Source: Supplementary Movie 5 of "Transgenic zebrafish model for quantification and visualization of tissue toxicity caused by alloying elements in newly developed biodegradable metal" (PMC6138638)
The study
The authors place zebrafish embryos, from 6 hours post fertilization (hpf), in medium containing chlorides of metals used in magnesium-based implants (Mg, Zn, Ca, Y or Al). They use transgenic lines with fluorescent organs to examine blood vessels, heart, liver and nervous system, and test cultured cells in parallel.

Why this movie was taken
It is the control for the aluminum chloride (AlCl3) heartbeat recordings, to be compared with a fish of the same line given 25 µM AlCl3. The fish is Tg(cmlc2:EGFP), in which the cardiac myosin light chain 2 promoter drives EGFP, so green marks cardiac tissue. The caption gives the age as 148 hpf; the methods list observations at about 144 and 168 hpf. Single panel, one fluorescence view, 83 frames of 320 by 240 pixels. No clock or scale bar is visible in the frames supplied; frame interval, magnification, orientation and the microscope used for this movie are not stated. The other, fainter green areas are not identified.

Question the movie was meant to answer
What are the shape and beating of the heart in a control fish at this age?

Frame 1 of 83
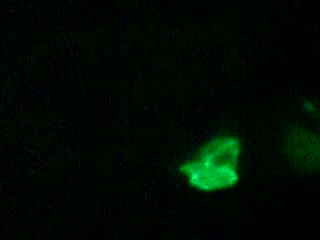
The myocardium of a six-day-old zebrafish larva is lit here by EGFP from the cmlc2 promoter, which is active in the muscle cells of both heart chambers. EGFP therefore reports where cardiac muscle lies; it does not report calcium or voltage, and blood and endocardium are unlabelled. In zebrafish generally, pacemaker cells at the venous inflow start each beat, the atrium contracts, conduction slows at the atrioventricular canal, and the thicker ventricle then ejects blood through the outflow tract, with valves limiting backflow.

The two chambers already sit folded side by side, as expected after looping. The compact, strongly labelled one is probably the ventricle, whose denser, trabeculated muscle packs more EGFP into the light path. The fainter one, with a dark interior, is probably the thin-walled atrium, apparently holding blood. The short point at the ventricle's end may be its outflow, which would put the head on that side; the diffuse patch beyond the opposite end could be yolk or gut autofluorescence.

One frame cannot fix the phase of the beat. As the untreated control, this heart sets the chamber shape and rhythm against which 25 µM AlCl3 will be judged.

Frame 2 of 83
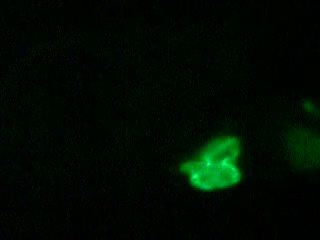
The ventricle has filled since the previous frame. Its muscle wall has moved outward, most clearly at the end away from the presumed outflow, and EGFP now forms a bright rim around a dimmer interior. That fits relaxing cardiomyocytes lengthening as unlabelled blood spreads the wall, leaving less muscle per unit area over the cavity; EGFP expression could not change this fast.

The atrium's dark interior has meanwhile narrowed to a slit, though its outer outline has hardly shrunk. Probably the atrium has contracted, pushed blood into the ventricle, and may already be regaining its outline; one frame cannot say whether its squeeze is ending or still under way. Tilting of the heart or motion in depth could also narrow the slit. Opposite changes in the two chambers support the earlier identification of atrium and ventricle.

Two bright points now flank a dimmer gap where the chambers meet, probably the muscular collar of the atrioventricular canal seen edge-on. The valve leaflets inside it are unlabelled, so their opening can only be inferred.

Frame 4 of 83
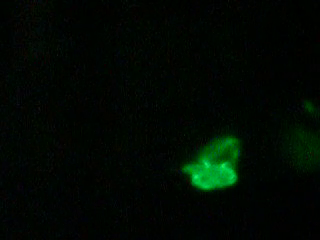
The ventricle has switched from filling to contracting. Its muscle is shortening along the chamber's long axis: the end away from the presumed outflow has pulled inward, the opposite shoulder and outflow tip have moved slightly toward it, and the lower wall has barely shifted. EGFP now looks more even across the chamber, as expected when trabeculated muscle crowds together and the cavity shrinks. Blood is probably being driven into the outflow tract, though neither blood nor valves are visible.

The atrium is relaxing at the same time. Its dark interior has reopened from a slit, probably as thinning muscle stretches around venous blood. The whole recording also became dimmer just before this frame, so most of the atrial wall's fading is not biological; only the wall nearest the outflow fades more than the rest of the heart. Ventricular contraction after the atrial narrowing fits the usual delay in conduction through the atrioventricular canal.

The canal's two bright points have not closed together and may be slightly farther apart, so they mark the muscular collar rather than the valve's state.

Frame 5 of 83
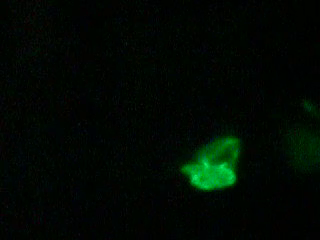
The ventricle is still contracting, but its length has hardly changed over this interval, so it is probably late in ejection. The end away from the outflow has pulled in further, while the opposite shoulder has begun to move back outward. The dim pocket near the outflow shoulder has largely filled with EGFP, as expected if trabeculae close in on a shrinking cavity.

The presumed outflow now looks broader and brighter, and its tip reaches slightly farther out. It may be stretching as it receives blood, but stretch alone should thin the label. The brightening therefore suggests that more muscle has come into focus or is overlapping in the light path.

The atrium continues to fill: its dark interior is clearer, and its wall nearest the outflow has bulged outward a little. Both canal points have shifted slightly toward the outflow, keeping about the same gap. The contracting ventricle probably tugs the whole collar with it; the valve itself remains unseen.

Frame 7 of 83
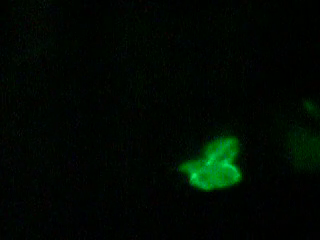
The heart has begun its next filling phase. The atrium is contracting: its wall nearest the outflow has pulled inward, EGFP has brightened as its muscle thickens, and the dark interior has almost closed. Because the outer outline shrinks this time, true contraction is now a better explanation than the tilting considered earlier.

The ventricle relaxes in parallel. In the frame between, both changes were about two-fifths complete: the atrial cavity had partly narrowed and the ventricle's end away from the outflow had partly swung out. A bright rim then reappeared around a dimmer interior as both finished. The chambers therefore change together, which fits the atrium pushing blood into a relaxing ventricle, and no separate earlier recoil is resolved. The outflow tip has moved slightly farther out, perhaps carried by the lengthening ventricle.

The canal's two points keep about the same spacing even as blood presumably passes between them, again showing they do not report valve opening.

The atrium is more tightly closed than five frames earlier, when its outline was already fuller. The present frame is therefore slightly earlier in the beat, so a full beat probably takes a little more than five frames; the unstated frame interval prevents conversion to a heart rate.

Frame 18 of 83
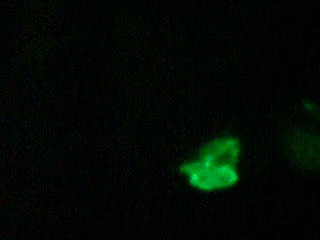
The heart keeps a steady, coordinated beat, and the current frame catches the ventricle part-way through filling. Its end away from the outflow has moved back out by nearly two-fifths of its full swing. The atrium still holds a dark cavity, but that cavity has narrowed by a similar share, so the atrium has probably begun to contract already. Ventricular lengthening and atrial emptying thus start together at this sampling, and the frame gives no clear sign of the ventricle recoiling before the atrial push.

Over the latest full beat the atrium empties within one to two frames, then refills over about four as its wall thins and bulges outward. The ventricle shortens over about four frames and re-expands in about two. Atrial contraction precedes ventricular contraction again, consistent with one-to-one conduction.

The fullest ventricular state now recurs after six frames, and the current state matches those six and twelve frames earlier. Frame 1 also matches it, though 17 frames back, one short of three beats; an image is probably missing near the start of the recording. Chamber shape and EGFP distribution are otherwise unchanged, a stable baseline for the AlCl3 comparison.

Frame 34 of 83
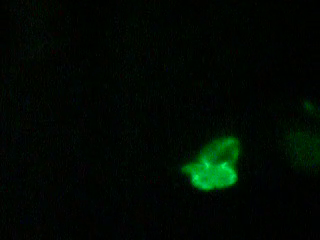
The ventricle is ejecting in the current frame: both its ends have drawn inward and its outline has become more compact, while the relaxing atrium holds a clear dark cavity. The same state occurred six frames earlier, and the part-filled state of the previous note recurs after twelve, matching two six-frame beats. In the latest beat, atrial contraction again precedes ventricular shortening, supporting stable one-to-one conduction.

The atrioventricular collar also changes with the beat. Its two points are crisp while the ventricle shortens, but the one farther from the outflow fades into the wall as the ventricle relaxes. Canal muscle probably crowds together and thickens during ejection, perhaps helping support the closed valve, though rotation into focus could look the same.

Neither chamber shows lasting enlargement or loss of motion, so this control's pumping pattern is holding.

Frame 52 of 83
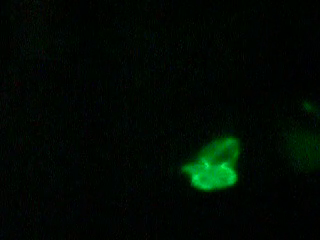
The control heart has held its rhythm and shape. The current frame again shows the ventricle ejecting while the atrium refills, with both chamber outlines and the two collar points nearly matching the previous state. That match after eighteen frames fits three six-frame beats with little accumulated drift, so the pacemaker is probably firing regularly, though beat-to-beat variation shorter than a frame would be missed.

The latest beat keeps the same order. The atrium collapses within about one frame as the ventricle reaches a broad, filled outline with dim pockets inside. The ventricle then shortens while the atrial cavity reopens over the next two or three frames. Every visible atrial contraction is followed by a ventricular one, so nothing suggests conduction block.

The atrium also regains its earlier size, with no sign of the back-up of blood expected from a failing ventricle. Ejected volume cannot be measured from this single view of muscle.

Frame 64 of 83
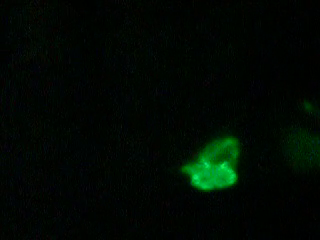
The heart's pumping state has not visibly changed: the ventricle is again in mid-ejection while the atrium refills, and both chambers and the collar closely match their state twelve frames earlier. That fits two more six-frame beats and extends the evidence for a regular pacemaker.

The latest beats also support the view that the chambers exchange blood in step. When the ventricle has made just under a fifth of its outward swing, the atrial cavity has narrowed by about a fifth; both then finish within one frame. An early recoil of the ventricle, separate from the atrial push, is therefore not resolved. The collar point farther from the outflow fades during that early lengthening and sharpens again as the ventricle contracts, so its change is tied to the beat.

The filled ventricle again shows two dim pockets separated by a brighter band, and both fade as it shortens. They are probably parts of the cavity divided by trabeculae or a fold of the wall; their recurrence suggests a stable muscle architecture being squeezed the same way each beat.

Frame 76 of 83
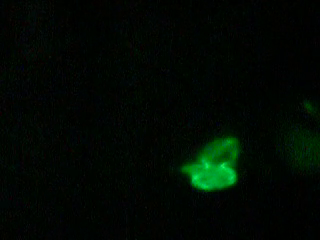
The heart's resting shape and pumping pattern have not visibly changed. The ventricle is again ejecting while the atrium refills, close to its state twelve frames earlier. The slightly more even EGFP in the ventricle is probably a small difference in phase, and two more six-frame beats fit a regular pacemaker.

The latest beat strengthens the account of filling. Just before the atrium collapses, the ventricle's outline has loosened by less than a tenth of its swing, compared with nearly two-fifths early in the movie, and the atrium's narrowing at that moment has fallen by a similar amount. A beat slightly longer than six frames would make each image fall a little earlier in the cycle, explaining both. Atrial contraction probably delivers much of the filling, though recoil and push could overlap within one frame.

The atrium empties mainly by drawing in its wall nearest the outflow, while its end farthest from the canal hardly moves, perhaps anchored by the venous inflow or pericardium. The ventricle then shortens more gradually, so atrioventricular order is preserved in this control.

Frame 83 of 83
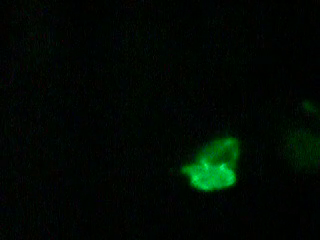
The ventricle is now late in ejection, with its end away from the outflow drawn further in than in the previous note's frame, while the atrium has refilled around a wide dark cavity. Seven frames have passed, so this phase fits one six-frame beat plus one frame of further shortening.

In this beat the ventricle barely lengthened until the atrium collapsed, then broadened abruptly and showed its two dim pockets again. The atrial cavity had also barely narrowed by then, so the slow drift of the sampled phase accounts for the smaller early step. Filling tied to atrial collapse fits other work in zebrafish larvae, where atrial contraction is the main determinant of ventricular filling (PMC8771564).

Across the movie, the sampled beats show two looped chambers contracting in atrium-then-ventricle order, with no lasting dilation, pause or dropped beat. Other larval zebrafish hearts beat about three to four times per second (PMC8533351), but the missing frame interval means this heart's rate remains unmeasured. The comparison with 25 µM AlCl3 can therefore rest on chamber shape, contraction order and regularity, and on rate only if the recording speeds are known.

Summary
Pacemaker cells, unseen here, presumably start each beat. The atrium contracts, the ventricle follows after an atrioventricular delay, and EGFP from the cmlc2 promoter shows the muscle doing this work. The atrial cavity closes in one to two frames as the ventricle broadens (frame 7; frame 2 is just past this point). The ventricle then shortens over about four frames while the atrium refills (frames 4 to 5), its long axis in this view shrinking by about 9%. Ventricular lengthening and atrial narrowing begin together, as in frame 18. The ventricle's end away from the presumed outflow swings outward 14 times. Fullest states fall at frame 7 and every six frames through frame 79, a beat of about 6.02 frames. Frame 1 matches frame 18, 17 frames later, because one image is apparently missing between frames 1 and 2; two other control recordings of the study show the same skip. Frames 64 and 83 show mid and late ejection with unchanged architecture. Times can be given only in frames because the frame interval is unstated.

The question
This control heart has two looped chambers, a compact, strongly labelled ventricle and a thinner-walled atrium, and beats in regular atrium-then-ventricle order without lasting dilation or a pause. The movie answers the question partly. Shape and contraction order are clear in the two-dimensional view: frames 1 and 18 show the part-filled ventricle, frame 7 the fullest, and frames 5, 64 and 83 contraction. The kymograph best shows regularity. Heart rate in beats per minute, ejected volume and valve function are not measurable. Chamber identity and outflow are inferred from anatomy and motion. One fish cannot define the normal range, and this movie alone cannot show an aluminium effect.

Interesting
First, ventricular lengthening tracks atrial narrowing. In the frame before the ventricle is fullest, each has completed about two-fifths of its change early in the movie and under a tenth by frame 78, as the sampled phase slowly drifts. Atrial contraction may therefore supply most filling, as reported in other zebrafish larvae (PMC8771564). I am moderately confident; recoil could still overlap the atrial push. Fast light-sheet imaging of both chamber volumes would separate them, as would measuring filling after optogenetic silencing of the atrium.

Second, the apparently short first beat is almost certainly a recording artefact. The one-frame skip after frame 1 and a brightness drop after frame 3 also occur in two other control movies of different fish. Beat regularity should be judged from frame 2 onward; timestamps would settle it.

Third, one point of the atrioventricular collar sharpens during ejection and fades during early relaxation. Canal muscle may thicken and brace the closed valve. Confidence is low, because rotation into focus could do the same. Three-dimensional imaging across the beat, with an endocardial label for the leaflets, would test whether the collar narrows as they close.

